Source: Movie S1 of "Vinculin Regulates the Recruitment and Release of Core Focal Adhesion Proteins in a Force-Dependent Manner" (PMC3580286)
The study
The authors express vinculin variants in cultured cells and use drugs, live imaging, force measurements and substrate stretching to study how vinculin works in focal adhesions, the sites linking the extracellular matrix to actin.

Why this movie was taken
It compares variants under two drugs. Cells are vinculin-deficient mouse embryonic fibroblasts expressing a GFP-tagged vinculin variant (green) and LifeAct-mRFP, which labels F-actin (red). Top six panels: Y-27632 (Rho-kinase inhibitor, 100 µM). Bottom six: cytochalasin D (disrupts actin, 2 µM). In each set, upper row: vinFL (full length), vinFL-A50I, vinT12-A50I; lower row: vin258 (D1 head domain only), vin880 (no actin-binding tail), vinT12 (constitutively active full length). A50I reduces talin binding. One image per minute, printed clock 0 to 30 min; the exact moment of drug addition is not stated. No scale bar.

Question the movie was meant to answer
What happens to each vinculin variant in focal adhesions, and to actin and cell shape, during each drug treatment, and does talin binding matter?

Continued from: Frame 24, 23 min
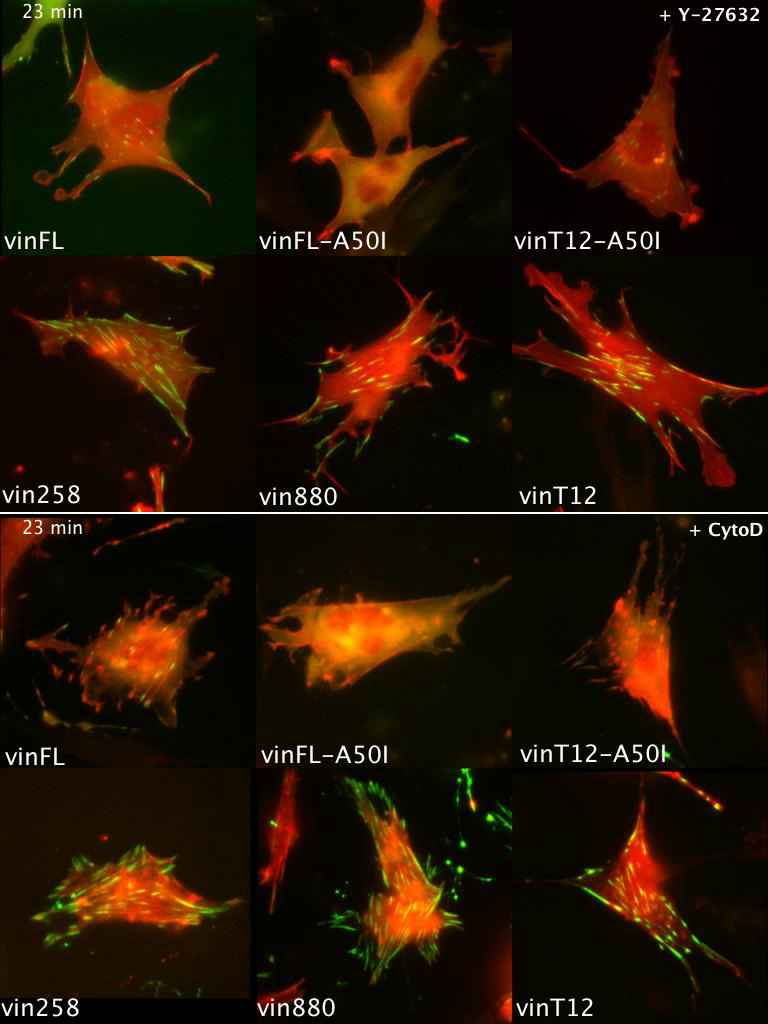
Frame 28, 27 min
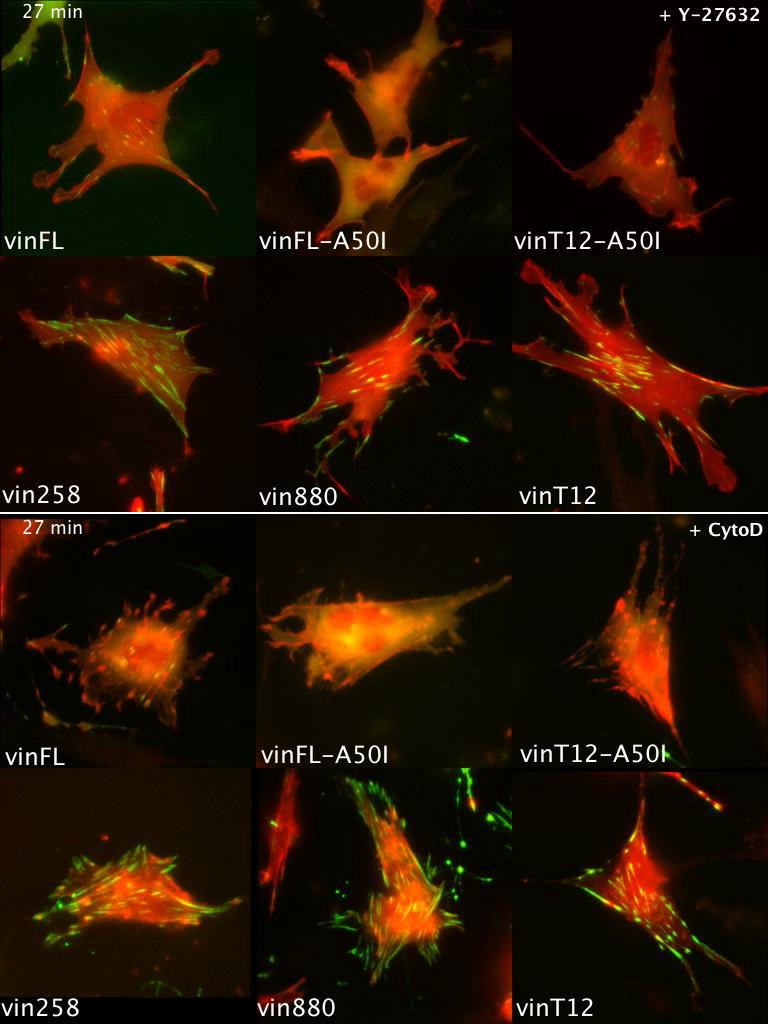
Vinculin's sorting between variants has nearly settled, while Rho-kinase-inhibited edges keep moving. Under Y-27632, vin258 and vin880 keep most of their remaining adhesions in place, whereas vinFL's streaks beneath the cell body fade a little further and vinT12-A50I keeps only faint ones. vinT12 differs again: streaks along one arm keep brightening while some older distal sites fade, so its total in adhesions stays nearly constant as the pattern is rebuilt.

Actin-rich protrusions still form and fail around these sites. vinT12 pushes out a rounded, vinculin-poor lobe beside its upper lobe, vin880's branched ruffle thins into fine strands as another tip curls up, and vinT12-A50I's corner ruffle breaks up and extends a thin process. Actin assembly therefore continues without full Rho-kinase activity, probably driven by Rac and Arp2/3.

Under cytochalasin D there is no comparable ruffling. vinFL keeps dimming and its margin strands look more beaded, and a second gap opens in the vinFL-A50I margin, but vin258, vin880 and vinT12 adhesions barely change. Their persistence beside fading vinFL still favours an exposed, talin-binding head as the basis of retention.

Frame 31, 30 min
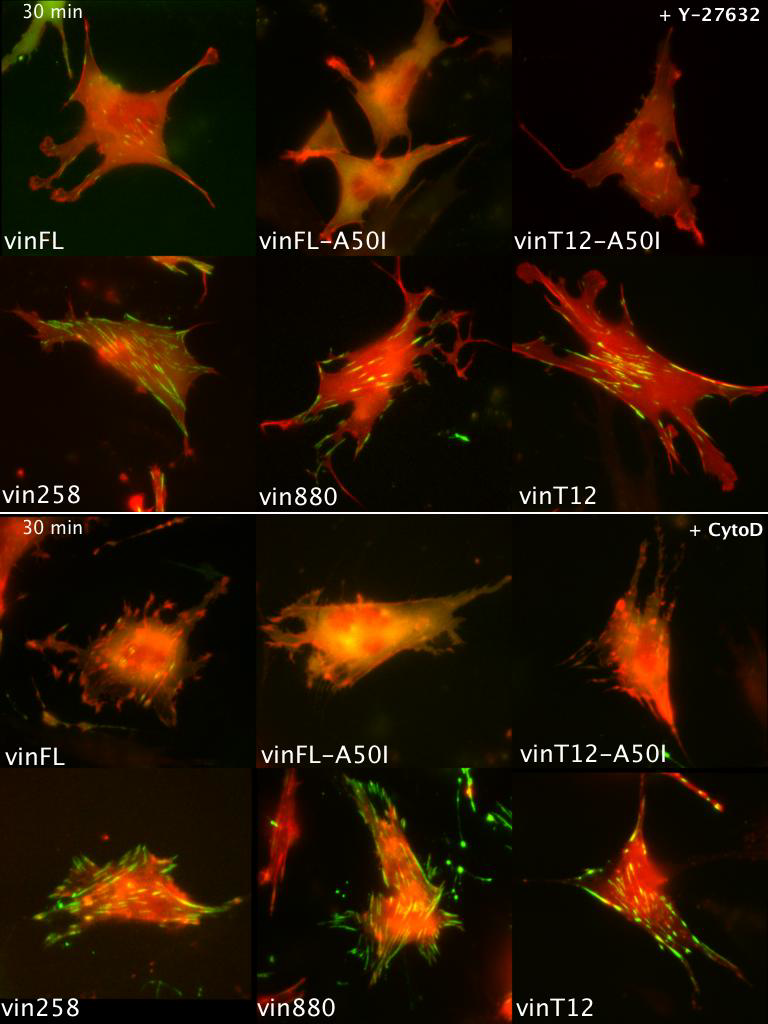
Open vinculin with weakened talin binding has not returned to adhesions at low tension. LifeAct drops out of the Y-27632 vinT12-A50I panel at 28 min (probably a missed exposure, since it returns at 29), and the GFP alone is dim and mostly cytosolic around a dark nucleus, with only small puncta left; this loss was mostly complete by about 15 min. vinT12, with the same opening but normal talin binding, keeps sharp adhesions and goes on strengthening streaks along one arm. Opening may therefore have aided recruitment before the drug, but it does not secure retention; that probably needs a strong head-talin bond, although these are single cells and bleaching may add to the loss.

Protrusions keep turning over without Rho-kinase. vinT12's rounded lobe grows without gaining obvious adhesions, a vin880 branch swells at its tip and then thins into strands, and vinT12-A50I's corner ruffle loses its thin process and narrows to a point.

Under cytochalasin D little changes: vin258 and vin880 hold about half of their starting adhesion signal and vinT12 about four fifths, while vinFL is mostly diffuse with a few small spots.

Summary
Focal adhesions link integrins through talin to actin. Vinculin's head binds talin and its tail binds actin, but head-tail binding can close the molecule. At 0 min, stress fibres pull on elongated adhesions, except in the vinFL-A50I cells, where vinculin is largely cytosolic with small peripheral adhesions.

In cytochalasin D, actin collapses from about 5 to 9 min, probably in the order the drug reached each cell. Both A50I forms leave as it collapses: by 9 min about a quarter to a third of their adhesion signal remains. vinFL falls from about 9 min to a third by 13 and a few spots at 30. vin258 and vin880 dim to about 55 to 65% and then hold, and vinT12 keeps about 80%, even where actin has withdrawn.

In Y-27632, both A50I forms lose about two thirds of their signal between 10 and 13 min, and vinFL fades from about 11 to 20 min to faint streaks. vin258 and vin880 end at a little under half, in their original pattern. vinT12 keeps nearly all of its total, but shifts and rebuilds its adhesions. The cells stay spread while ruffles turn over. Probably, losing tension hides talin's vinculin sites and released vinFL recloses.

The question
The movie answers largely. The sorting is clear at 17 and 30 min against 0 min: vin258, vin880 and vinT12 stay in adhesions under both drugs, the tailless two partly, while vinFL and both A50I forms largely leave. Cytochalasin collapses actin and leaves ragged or narrowed cells; Y-27632 blurs many stress fibres and permits ruffling without detachment.

Talin binding matters: vinT12 stays where vinT12-A50I goes, while tailless forms show that direct actin binding is not required for retention. In other work, open vinculin binds talin under both drugs, and A50I blocks this (PMC7039207). Talin is unseen here, and each condition shows only one or two cells. Uncertain, staggered drug timing limits comparison of rates. Bleaching is a lesser worry, since cytoplasm brightens as vinT12-A50I leaves, and in a companion movie vinFL leaves while vinT12 stays in the same cell.

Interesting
First, elongated vin880 and vin258 adhesions keep their place outside the collapsed actin from 9 to 30 min. Bound heads may stabilise an integrin-talin scaffold without stress fibres; a companion movie shows talin staying with vin880 in cytochalasin D. The observation is firm, the cause likely. Photobleaching recovery of talin and integrin, with and without vin258, would test it.

Second, the Y-27632 vinT12 cell bends old adhesions and strengthens new streaks along its arms from about 15 min, while its paddle-shaped lobes stay vinculin-poor. In cytochalasin D, vinT12 adds almost none. Growth may need remaining actin and a steady edge, but not high tension. I am moderately sure; new adhesions under Y-27632 are reported elsewhere (PMC7039207). Counting them in many cells, with cytochalasin added later, would test it.

Third, under Y-27632 vin880's protrusions break into branched strands, while vinT12 makes broad lobes. The vinculin tail might help hold lamellae together, but confidence is low because these are single cells of different shape. Scoring many cells, including vinT12 with a mutated actin-binding site, would test this.

